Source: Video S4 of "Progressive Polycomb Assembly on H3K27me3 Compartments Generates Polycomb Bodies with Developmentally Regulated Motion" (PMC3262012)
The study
The authors use live confocal imaging of Drosophila embryos to study how Polycomb bodies (nuclear spots of Polycomb group proteins) and chromatin are arranged and move in the nucleus during embryogenesis.

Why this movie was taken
It is part of the description of chromatin motion. Living embryos express the histone variant H2Av fused to GFP (shown in white), which marks chromatin and forms many small domains in euchromatin. Epidermal nuclei in the anterior part of the embryo were imaged. Part of the fluorescence, about half of a selected nucleus, was bleached with the laser (10.5 s, during a 2D series); then 3 µm-thick volumes were recorded every 3 s for 3 min. The file opens with a title card, and appears to join several clips; the last is labelled 'Stage 15 4D during 3 min', with X (green) and Y (red) axis arrows. The paper did this at stages 5, 11 and 15; the order of clips, and whether the 2D bleaching series are included, is not stated. No scale bar or running clock is visible in the frames checked.

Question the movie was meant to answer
After half of a nucleus is bleached, what happens over time to the labelled chromatin and to the border between the bleached and unbleached parts?

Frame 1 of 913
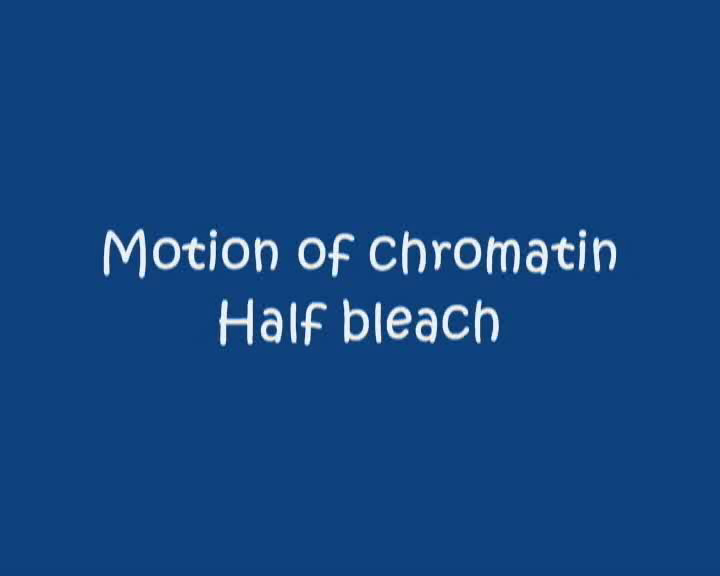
The system is the interphase nucleus of a surface cell in a Drosophila embryo, in the epidermis or in the blastoderm that precedes it, where DNA wrapped on histone octamers folds into chromosome territories. H2Av, the fly's H2A.Z/H2A.X-type variant, sits in nucleosomes along much of the genome, so H2Av-GFP marks the chromatin fibre itself and shows euchromatin as many small domains. In other systems, chromatin loci jiggle by thermal and ATP-dependent motion but are held to small volumes by their own polymer chain, their neighbours and attachments to the lamina, while whole nuclei can also drift or rotate.

Bleaching half of a nucleus destroys GFP fluorescence without removing the histones, and so writes a border onto the chromatin. Three processes could then change it. Chromatin mixing would blur or roughen the border, whole-nucleus rotation would turn it while keeping it sharp, and exchange of H2Av-GFP through the nucleoplasm would refill the dark half. Core histones elsewhere exchange slowly, with H2A-type dimers faster than H3–H4, so over 3 minutes the border should probably report mostly chromatin movement.

No nucleus is visible yet: this frame is only the title card, "Motion of chromatin, Half bleach", so the starting state of the chromatin and the embryonic stage remain unknown.

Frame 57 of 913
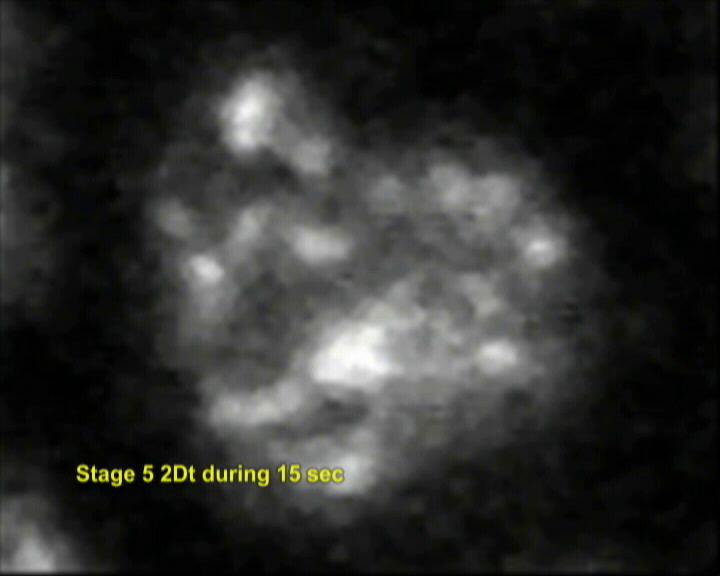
At stage 5 this blastoderm nucleus is in the long interphase of cycle 14, when the blastoderm cellularises and broad zygotic transcription begins, before an epidermis has formed.

H2Av-GFP shows the chromatin packed unevenly: compact clumps and short strands are set in a dimmer mesh, with one large, dense mass near the nuclear centre and several foci along the periphery. In the same study's unbleached stage 5 recordings, planes labelled heterochromatin show coarse clumps like these, whereas planes labelled euchromatin are finely granular. This plane therefore probably cuts clustered pericentromeric heterochromatin, although H2Av alone cannot prove it and overlapping folded fibre could add to the large mass. The darker pockets are probably chromatin-poor nucleoplasm, and the largest might include the nucleolus.

Labelled domains remain on all sides with no straight border, so the nucleus is probably still unbleached. The "2Dt during 15 sec" label suggests this is the bleaching series. One image of this nucleus cannot yet show motion.

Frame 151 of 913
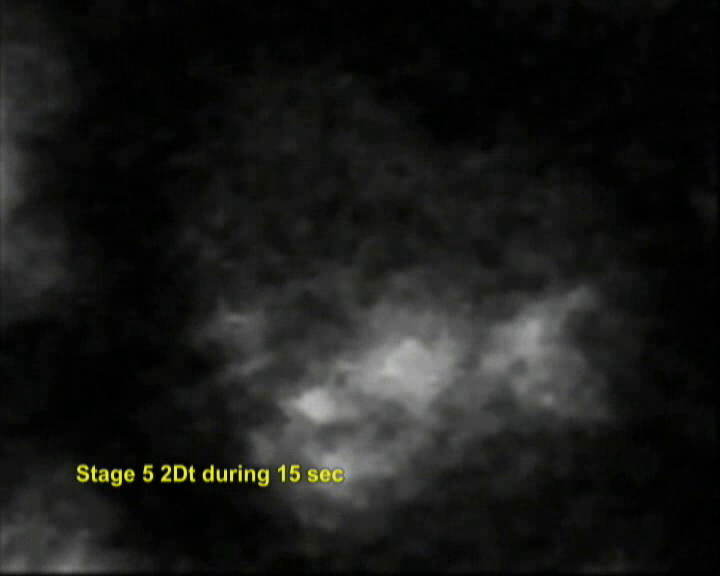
The laser has now erased GFP from a little under half of this nucleus. The bleached chromatin is presumably still there, because a faint mottled mesh persists where the bright domains were. Its signal rises once, in about the first second, from roughly 6 to 11% of the prebleach level well away from the border, and then stays flat to the end of the series. A free nucleoplasmic pool of H2Av-GFP would spread this quickly, but so would GFP leaving a reversible dark state: H2B-GFP nuclei bleached whole, with nothing left to flow in, still regain 6.5–16% (PMC4169462). Either way, no continuing refilling follows, which fits labelled histone held mostly in nucleosomes.

The unbleached domains move on a timescale of seconds. The large central mass, the strand beside it and the focus near the opposite edge shift the same way, and the neighbouring nucleus also edges into view, so much of this is probably drift of the tissue or embryo. The domains also change relative to each other: strand and mass draw closer, and the mass becomes dimmer and more diffuse. Local chromatin motion could do this, but so could nuclear tilt or focus drift in a single plane. The border remains recognisable, though uneven, with no large-scale mixing.

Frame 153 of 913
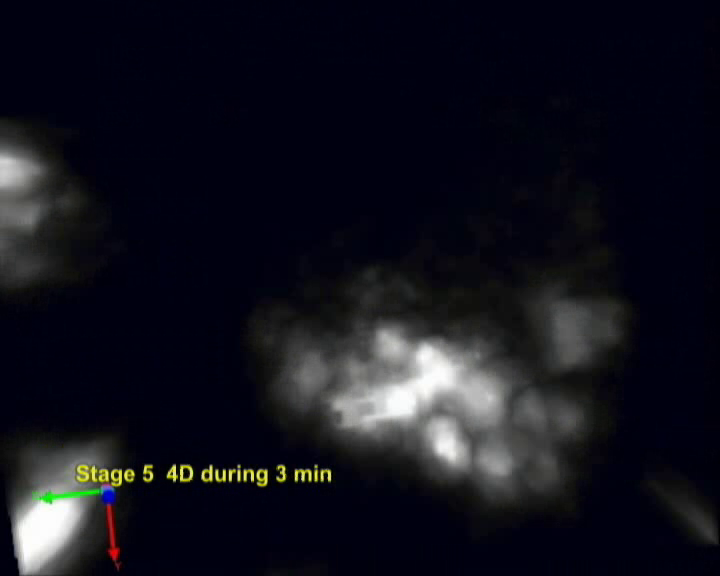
The movie now shows the half-bleached stage 5 chromatin as a volume, so the abrupt change in pattern comes from the new recording and rendering, not from chromatin rearranging. This is probably the same nucleus, and it gives the starting state for the 3-minute series.

Through the imaged depth, the unbleached H2Av-GFP chromatin forms a cluster of rounded domains, the brightest joined into a branched chain and dimmer ones spread around it. The large mass seen in the single plane may therefore be several adjoining domains, though the two views cannot be matched one to one. Cycle 14 nuclei elongate with their centromeres gathered apically, so a 3 µm slab probably samples only part of each chromosome's path.

The bleached half is almost black, partly because display contrast hides its faint mesh. The border is already irregular, following individual domains, so later roughness alone will not prove mixing.

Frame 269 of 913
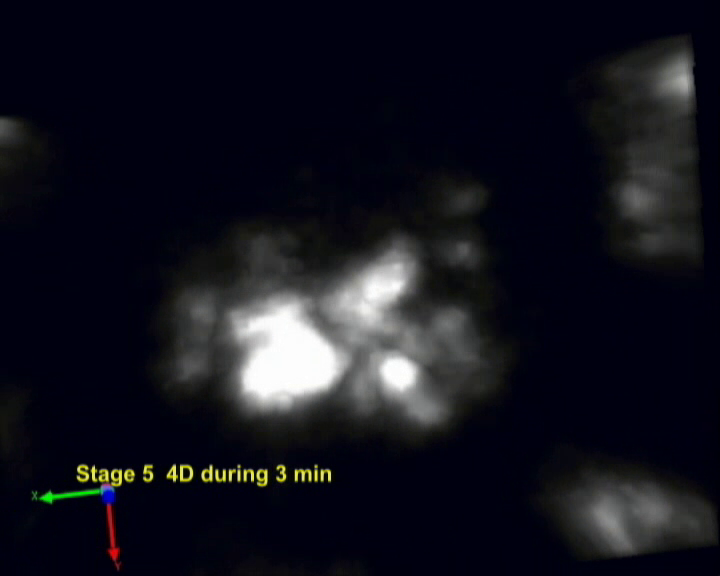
The half-bleached nucleus moves as a body while its chromatin shifts locally, and the two halves do not mix. It drifts past its early position, mostly late in the interval, as one neighbour leaves the field and others enter on the opposite side, so the blastoderm layer or the whole embryo is probably moving.

Early on, a very bright mass appears within the unbleached half and then persists. New H2Av-GFP could hardly accumulate so fast and so locally; more likely, axial movement or tilt brings dense chromatin into the 3 µm slab, perhaps the apical pericentromeric heterochromatin, though local clustering could contribute.

The mass, the compact focus beside it and the peripheral domains then change bearing in roughly the same sense, which suggests modest rotation or tilt. Spacing and shape also change, and the branched cluster becomes a more distinct strand, indicating local deformation. The border turns more ragged as small domains stand out along one flank, but the bleached half stays largely dark, supporting slow histone exchange and confined chromatin.

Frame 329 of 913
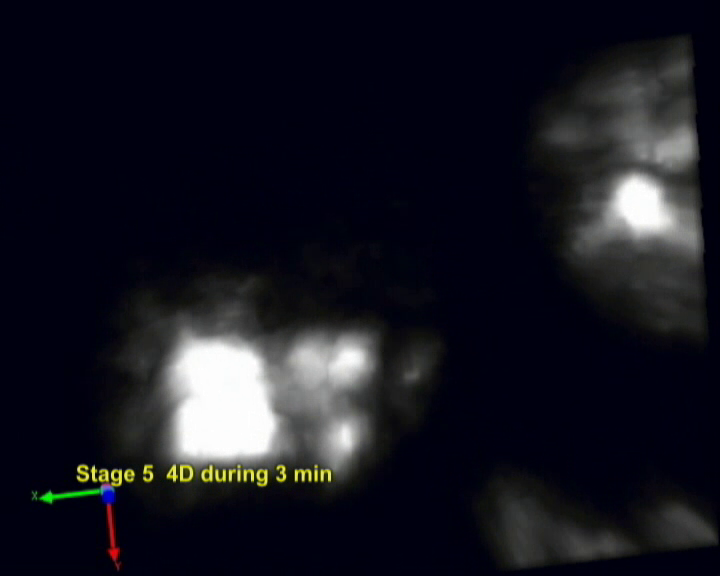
The two halves still do not mix while the stage 5 nucleus keeps moving as a body. It drifts steadily with its neighbours in the same general direction, so the blastoderm layer or whole embryo is probably still shifting.

A very bright H2Av-GFP mass now also appears in an unbleached neighbour, around mid-interval. This strengthens my earlier reading that axial movement or tilt brings dense chromatin, perhaps apical pericentromeric heterochromatin, into the slab, and that bleaching is not the cause.

In the half-bleached nucleus, the dense mass grows into a broader block, its saturated area rising by about two thirds, while the notch in its side becomes shallower. Saturation hides its inner structure, and more dense chromatin entering the slab or overlapping in depth explains this more readily than new histone. The strand beside it shortens and resolves into two adjoining foci, while the compact focus keeps its place on the far side. This could be local chromatin deformation or the strand tilting in depth.

The small domains that made the border ragged fade, and the border becomes flatter, so that raggedness was not progressive mixing. The bleached half shows no clear refilling.

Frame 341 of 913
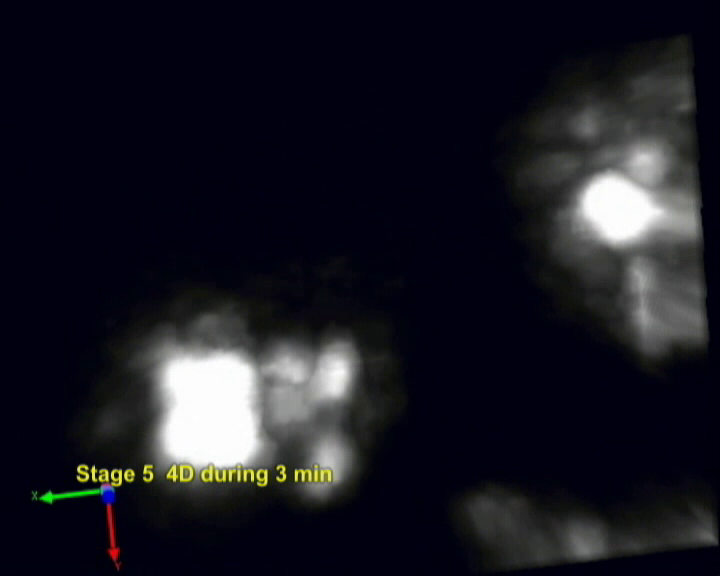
The stage 5 chromatin fluctuates locally within a stable arrangement, and the bleached and unbleached halves stay apart. In the half-bleached nucleus, the two foci beside the dense H2Av-GFP mass briefly blend into an oblique strand and then resolve again, while the outer one ends up elongated toward the compact focus. That reversal suggests confined jiggling or small tilts of the fibre rather than directed rearrangement. The dense mass stays saturated and about the same size, and the shallow notch in its side fades and partly returns.

The nucleus and its unbleached neighbour drift a little further in the same general direction. The neighbour's dense mass enlarges, a separate focus sharpens beside it and a thin strand comes into view, which again fits chromatin entering the slab by axial or lateral tissue movement.

Faint domains remain along the border, but none penetrates far into the bleached half, which still shows no clear refilling.

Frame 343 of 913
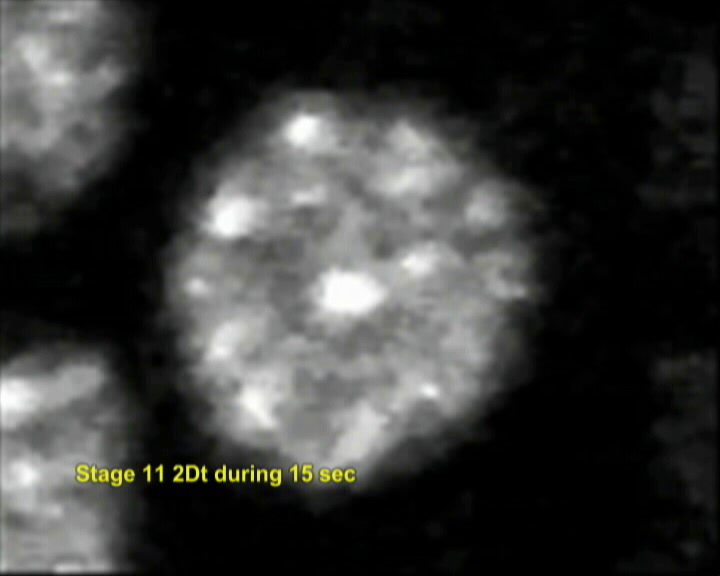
The stage 5 series has ended, and the system is now a different, older nucleus at stage 11, so none of the change from the last frame is chromatin rearranging. By this stage the germ band is extended and the cells have left the blastoderm for the epidermis, where they pass through the asynchronous postblastoderm cycles.

This nucleus is in interphase, with no condensed chromosomes. H2Av-GFP shows one dense, roughly central domain, many smaller foci concentrated toward the periphery, and a finer mesh between them. The central domain could be clustered pericentromeric heterochromatin, and the peripheral foci might include lamina-associated chromatin, but neither is marked here. The dim pockets are probably chromatin-poor nucleoplasm.

Labelled chromatin reaches all sides without a straight border, so the nucleus is probably still unbleached, and this is its baseline. If chromatin becomes more constrained as development proceeds, these domains should shift less relative to one another than at stage 5.

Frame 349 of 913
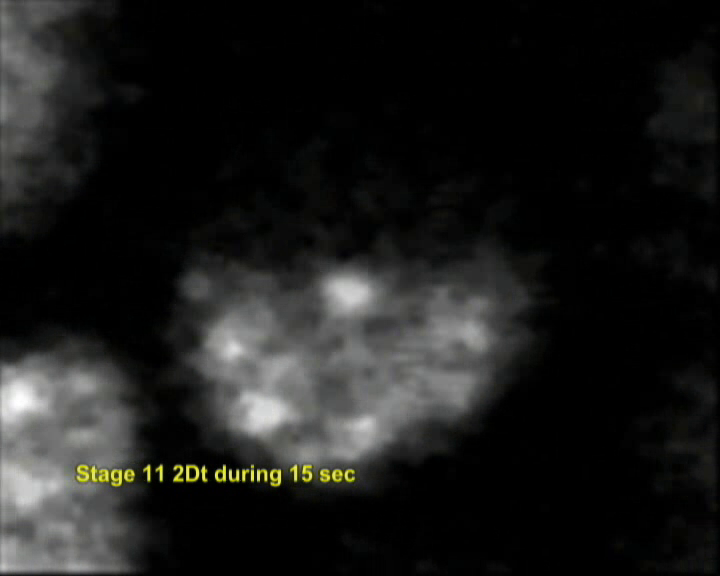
The laser has erased GFP from one half of this stage 11 nucleus. The loss is abrupt and stops along a fairly straight line near the central dense domain, so it is photobleaching and not chromatin leaving; only a very faint mesh remains beyond the line. This confirms that the earlier stage 11 images were the unbleached baseline.

During that baseline, the central domain and main peripheral foci kept their neighbours and bearings while their outlines and brightness fluctuated. That fits confined chromatin motion, though small focus shifts could contribute.

The central domain survives at the border but is smaller and dimmer, probably because the bleach caught its edge. The spared half also dims somewhat, as does the neighbouring nucleus level with the bleached half, while the other neighbour stays bright. Stray bleaching light probably explains the neighbour's loss; within the target, depletion of mobile H2Av-GFP could add to it. No refilling or border change is visible yet, but too little time has passed to judge mixing.

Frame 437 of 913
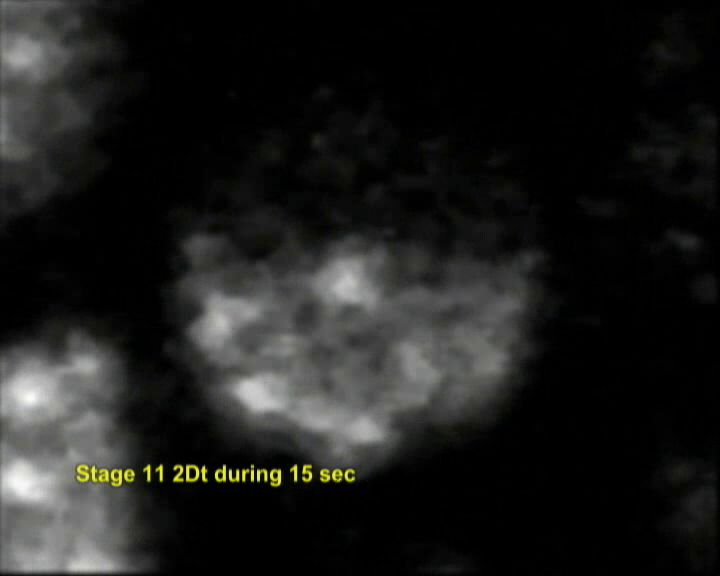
The stage 11 chromatin keeps fluctuating locally while its overall arrangement, and the division between bleached and unbleached halves, holds. The dense H2Av-GFP domain stays at the border throughout, rounding, broadening and finally becoming dimmer and irregular, and the two foci along one flank keep their order. On the opposite side, compact domains sharpen late and then soften again, so they probably wobble within small volumes or pass through the focal plane rather than travel.

Near the end, the dense domain and flank foci shift slightly toward the bleached side while the focus at the far edge barely moves, which suggests minor tilt or deformation. The nucleus drifts little, so relative positions are easier to follow here than at stage 5. That fits more constrained chromatin, but one nucleus cannot establish it.

The bleached mesh becomes marginally easier to see. Far from the border it rises from about 2 to 4% of its prebleach level in the first second or two and ends near 5–6%, so any mobile histone pool that refills it is very small, and reversible GFP dark states or a focus change could account for all of it. Next to the border the signal rises more, from about 7 to 14%, mostly late, as spared chromatin shifts toward it. No labelled domain clearly crosses the border.

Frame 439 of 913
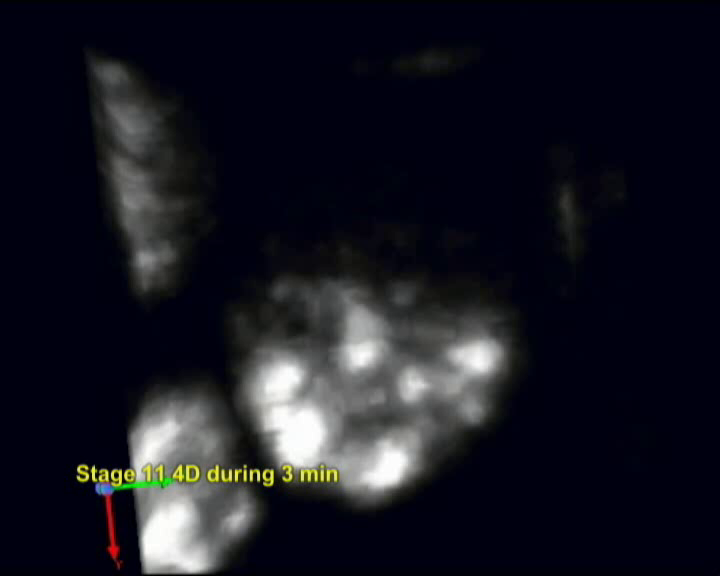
The stage 11 chromatin has not rearranged here; the recording has switched from a single plane to a rendered 3 µm volume, which now gives the starting state for the 3-minute series. It is very probably the same nucleus, because the dense H2Av-GFP domain still sits near the border, two foci still lie along one flank and another at the far edge, and the dimmed and bright neighbours keep their places. That the pattern survives the switch, unlike at stage 5, suggests little motion between the recordings.

Through depth, the spared half holds several compact, bright domains, mostly near the periphery, joined by a dimmer mesh. The strong domain on the flank opposite the paired foci was faint in the plane, so it probably lies mainly above or below it. Bright domains could be heterochromatin or overlapping fibre.

The bleached half is nearly black, partly through display contrast. Faint domains already make the border uneven, so only further change should count as mixing.

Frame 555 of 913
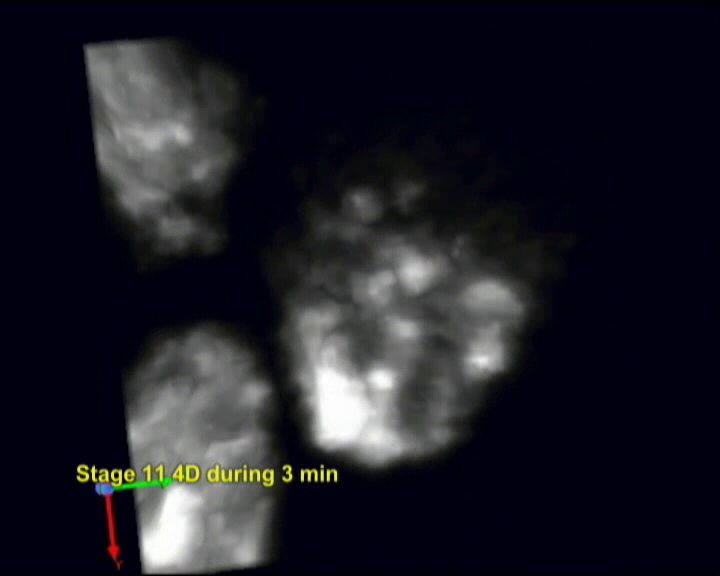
The stage 11 chromatin deforms locally but does not mix across the nucleus. The half-bleached nucleus drifts toward its bleached side and its neighbours move the same way, so the epidermis or embryo is probably shifting. The low drift of the brief planar series therefore does not hold over this longer period.

Most H2Av-GFP domains keep their order, and the strong domain near the border stays between the two flanks. The clearest change is on the flank with the paired foci: the member nearer the spared pole, now the brightest domain, and its neighbour at that pole draw together into one saturated mass, then partly separate, while the other member of the pair dims late. Local clustering or overlap in depth could explain this. On the opposite flank two compact domains persist.

Two small domains become distinct beyond the border early and persist, so the labelled region reaches farther into the bleached side. This could be local extension, but tilt or axial shift exposing incompletely bleached chromatin is also likely. Most of the bleached half stays dark, without clear refilling.

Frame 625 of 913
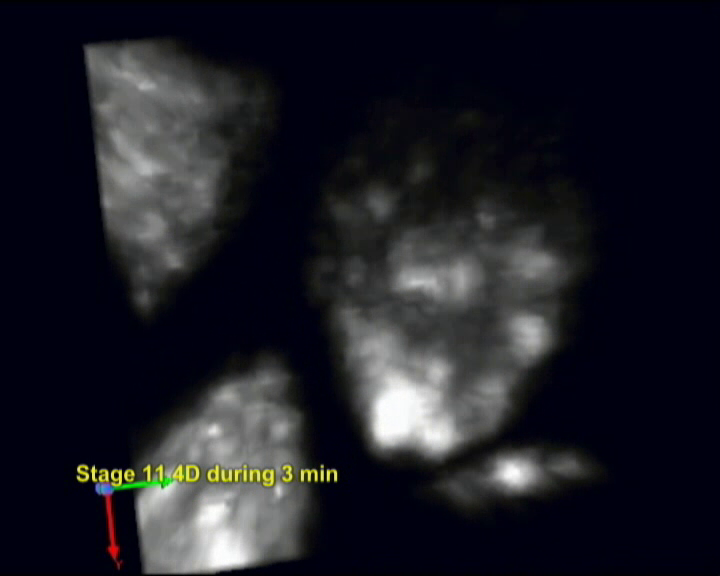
The stage 11 chromatin keeps fluctuating locally while the nucleus moves as a body, and the two halves still do not mix. The drift comes mostly late and now runs sideways, away from the flank that carries the saturated mass. The neighbours shift the same way, so the epidermis or embryo is probably moving.

A thin slice of another nucleus appears beyond the spared pole, vanishes, then returns larger. That reversal suggests the tissue also bobs in depth, moving chromatin in and out of the 3 µm slab. Much of the brightness change in the target may have this cause: the saturated flank mass shrinks and recovers, and the small focus beside it fades and returns.

The H2Av-GFP domains near the border blend, resolve into three foci, then merge into a short bar, yet stay between the same flanks. This fits confined motion, though depth changes contribute. The two small domains beyond the border remain, faintly, without advancing, which argues against progressive invasion. The bleached half shows no clear refilling.

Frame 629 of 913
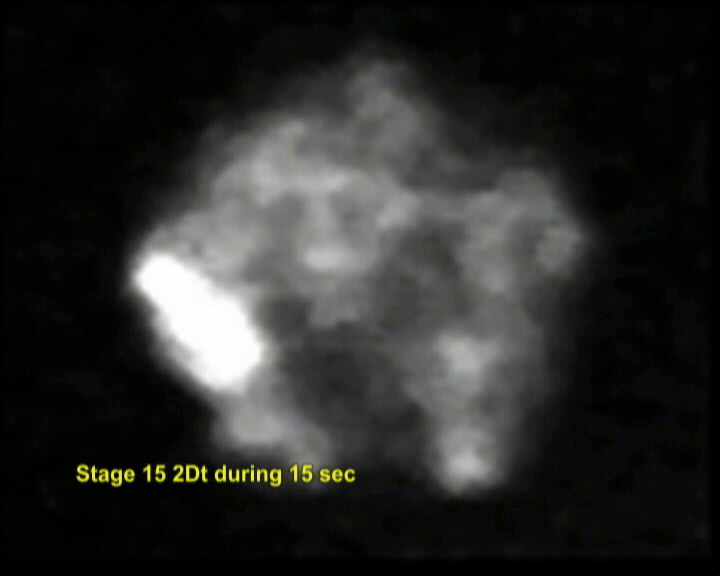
The stage 11 series has ended, and the system is now a different, older nucleus at stage 15, so its new layout is not chromatin rearranging. By this stage most epidermal cells are known to have left the cell cycle after division 16 and are differentiating, so this is probably a postmitotic G1 nucleus.

H2Av-GFP is concentrated in one elongated, saturated mass against the nuclear edge, far brighter than the loose mesh of strands and small domains elsewhere. Pericentromeric heterochromatin gathered into a chromocentre at the periphery would look like this, though no heterochromatin marker confirms it. The large dim pocket beside it may be the nucleolus, since the fly's rDNA lies within heterochromatin, or just chromatin-poor nucleoplasm.

Labelled chromatin extends around most of the nucleus without a straight border, so this is probably the unbleached baseline. If differentiation constrains chromatin, these domains should hold their relative positions more closely than before.

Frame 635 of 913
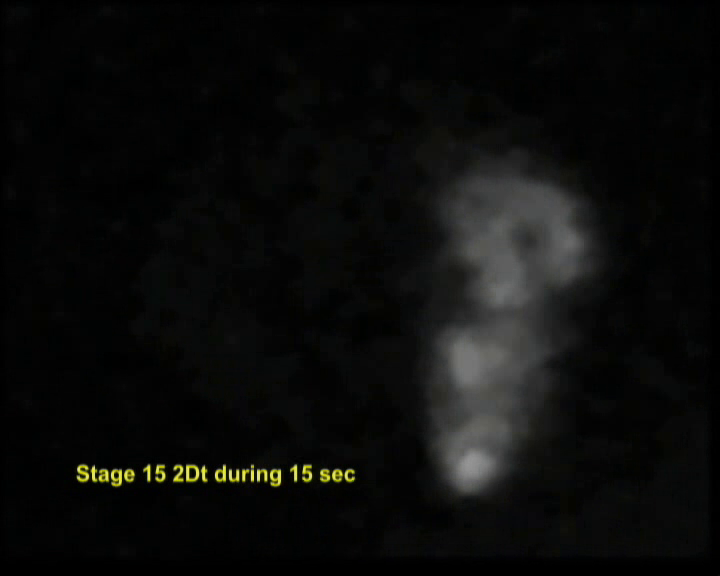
The laser has now erased GFP from well over half of this stage 15 nucleus, confirming that the earlier image was the unbleached baseline. Even the saturated peripheral mass has vanished abruptly. A whole heterochromatin domain could not disperse that fast, so its histones are presumably still in place, carrying dead GFP.

Before the bleach, that mass and the bright focus at the opposite lower edge kept their positions, while the looser mesh between them changed its fine outline. This fits local fibre fluctuation within a stable layout, though noise and small focus shifts could contribute.

The spared chromatin forms a strip along one flank: a looped domain around a dim pocket, a middle domain and the edge focus, still in their prebleach order. It is also dimmer, perhaps from stray bleaching light or loss of mobile H2Av-GFP. The border is already notched between domains, and no refilling is visible so soon.

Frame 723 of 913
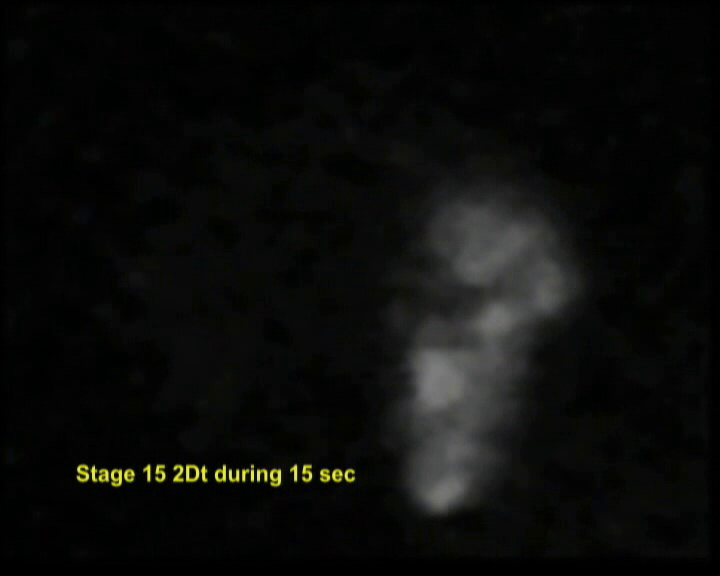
The stage 15 chromatin drifts mainly as one body, with small local deformations, and the bleached and spared parts stay separate. The looped domain, middle domain and edge focus keep their order while the whole strip moves slightly toward the bleached side and along its own length, mostly in the second half. No neighbouring nucleus is visible for comparison, so this could be tissue movement or nuclear drift.

Within that frame, the H2Av-GFP domains fluctuate reversibly: the middle domain diffuses, sharpens and broadens, and the edge focus flattens and rounds again. This fits confined fibre motion, though focus changes and movement during the line scan probably contribute. A longer-lasting change is that the loop becomes a hook, joined to the rest by a small focus, as its dim pocket becomes less distinct and the notch beside it deepens. Slight bending or tilt could explain this.

The bleached part stays dark, and its former peripheral mass does not reappear, so no rapid histone refilling is evident over these seconds.

